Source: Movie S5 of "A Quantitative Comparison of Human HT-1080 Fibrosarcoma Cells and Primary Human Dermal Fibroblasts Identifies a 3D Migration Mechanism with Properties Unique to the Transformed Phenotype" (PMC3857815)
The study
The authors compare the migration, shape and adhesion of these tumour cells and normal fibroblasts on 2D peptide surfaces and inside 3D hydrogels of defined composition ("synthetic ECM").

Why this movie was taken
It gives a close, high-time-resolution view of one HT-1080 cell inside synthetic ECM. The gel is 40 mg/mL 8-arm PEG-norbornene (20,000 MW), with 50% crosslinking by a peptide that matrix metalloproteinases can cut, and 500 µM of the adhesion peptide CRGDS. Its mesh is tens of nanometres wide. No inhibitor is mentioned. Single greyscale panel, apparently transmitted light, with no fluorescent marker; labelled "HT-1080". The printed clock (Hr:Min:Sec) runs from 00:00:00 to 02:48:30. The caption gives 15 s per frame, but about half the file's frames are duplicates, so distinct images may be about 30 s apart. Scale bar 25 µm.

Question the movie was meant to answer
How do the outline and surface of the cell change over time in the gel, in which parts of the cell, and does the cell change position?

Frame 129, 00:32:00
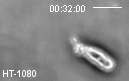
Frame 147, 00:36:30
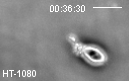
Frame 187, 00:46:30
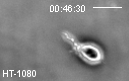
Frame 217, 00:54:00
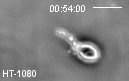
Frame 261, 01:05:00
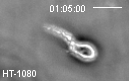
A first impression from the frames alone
Bulk passes the neck in intermittent surges, the second only minutes after the first late one. Seen: the smooth body front pushes into the process at about 00:28-00:32, 01:52-01:53 and 02:00-02:01. Each push is followed by rear retraction, one of them about 4 µm in 30 s. At 01:30 and 02:09 the body instead packs against the neck without surging. Roughly 80 min separate the first two surges, but only about 8 min separate the next two. Inference: passage may be gated by nuclear deformation, neck width or local digestion, and a channel widened once may be quick to reuse. A steady protrude-and-contract cycle with one clock does not predict such unequal intervals.

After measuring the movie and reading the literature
Tumour cell hauls its body in rare bursts
One tumour cell tunnelling through a dense gel pulled its rear forward in three fast bursts between long slow creeping; the last two came 8 minutes apart but crossed successive stretches of gel, so they do not show a second use of an opened channel.

What drives the bursts is untested: the movie shows one cell with no label for nucleus, myosin or gel. What can be seen is its shape and position.

The rear creeps at about 0.2 µm/min and makes three fast advances, near 32.5, 113.5 and 122 min, each at about 2.5-3 µm/min. All three appear at four of four thresholds. The reader's times and the 4 µm step in 30 s are right. The core leads the rear in two of three; in the third they move together. The tip hardly moves meanwhile, so this is not drift. These bursts hold roughly a third of the travel; the rest is slow.

Neither of the two supposed failed attempts is a failure. Around 01:30 the rear advanced 4.7 µm slowly; at 02:09 it was finishing the third surge, with another 4.7 µm. So there is no failed passage to compare.

Channel reuse fails on position. The body front is at about 54-61 µm in the second surge and 64-80 µm in the third, with no backward step between. A width threshold fits poorly: the first surge passed the narrowest neck, though neck measurements are weak.

I favour an extend, fill and haul cycle. From 40 to 112 min the front share of estimated volume rises from 0.23 to 0.57, and by 136 min it is back to 0.22. That rise and fall holds in 16 of 16 settings, and the front stays half loaded between the late surges. This suggests, without proving it, two pulls of one haul. Three results count against it. The body was already narrow before the second surge and returned to that same width afterwards. Loading before the first surge depends on where the front is said to begin. The volume estimate is not conserved. Chance also survives: three random events include a gap of 8 min or less 26% of the time. One clock cannot be tested.

Neither of two testable sister movies clearly repeats the pattern: S6 has one weaker episode, and S7 mostly creeps.

The source paper describes contractile movement, constriction rings and bulge-linked advance; in what I read it uses this movie for blebbing. The nearest paper I opened reports bursts in HT1080 cells squeezing through collagen and microchannels. What remains new is modest: the same sort of movement, in one cell, in a nanoporous gel it must digest.

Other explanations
1. Reuse of a once-widened neck (about 7%). Against: smooth-body front at about 54-61 µm in surge 2 and 64-80 µm in surge 3, with no backward step of front or rear at 110-126 min at 2 of 2 thresholds. The separation exceeds the drift error. The front's sudden 68 to 76 µm move at 120-121 min may partly be dark areas merging. For: only the short interval.
2. Neck-width threshold (about 10%). Against: surge 1 passed the narrowest neck (about 6 µm), the slow 86-93 min step had 7.1, surges 2-3 had 8-8.4. For: the tube at site 56 widened from 7.2 to 8.7 µm between 84 and 108 min. Automatic neck position was unreliable, so this is weak evidence either way.
3. Nuclear squeezing and recoil set the timing (about 35%, can coexist with the best reading). For: the body narrows at 3 of 3 surges at 4 of 4 thresholds, though by only about 1 µm at the late two, and HT1080 cells do this in PMC6627020. Against: speed peaks near minimum width, not during rounding. Required test, a labelled nucleus, cannot be run.
4. Three independent events, timed by chance: not excluded. A gap of 8 min or less arises 26% of the time and an interval ratio of 10 or more 18%.
5. Drift, focus or splice artefact (under 3%): tip does not jump with the rear; the kept frames are all distinct.

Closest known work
Nearest, opened in part: PMC6627020 (Krause 2019). HT1080 in collagen and microchannels move in bursts (0.87 vs 0.15 µm/min) tied to nuclear squeezing and re-rounding. Same: cell line, fast bursts between slow movement, narrowing. Differs: labelled nucleus, existing pores; fluctuations small or absent where space suffices. Left as new: bursts in one cell in a nanoporous, digestible synthetic gel with no inhibitor mentioned, and gradual forward loading before the late pair.
PMC11338266 (opened in part): MDA-MB-231 in preformed hydrogel channels, front pull then rear push, failed attempts in narrow channels.
PMC7480866 (opened in part): model of push-pull and rear-squeezing cycles, successful and unsuccessful.
Abstracts only: PMC6863396 (rear retraction and membrane tension), PMC6015082 (MT1-MMP digest-on-demand).
PMC3857815: source paper, opened.

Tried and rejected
Automatic neck position jumps between minima along the process; fixed gel sites and core front were used instead. Small-patch registration gave implausible offsets, replaced by local correlation. Bright-outline rear tracking in S7 gave threshold-dependent peaks, one up to 7 µm/min, and then failed; dark-core tracking in four panels agreed better, apart from isolated jumps of the core's back edge to 2.2-2.3 µm/min in single panels. The S7 shortening at 35:45 partly reverses within a minute and was not counted. My earlier statement that lack of re-rounding itself shows one unfinished haul was too strong after a check and is withdrawn. Interval regularity cannot be tested with three events.

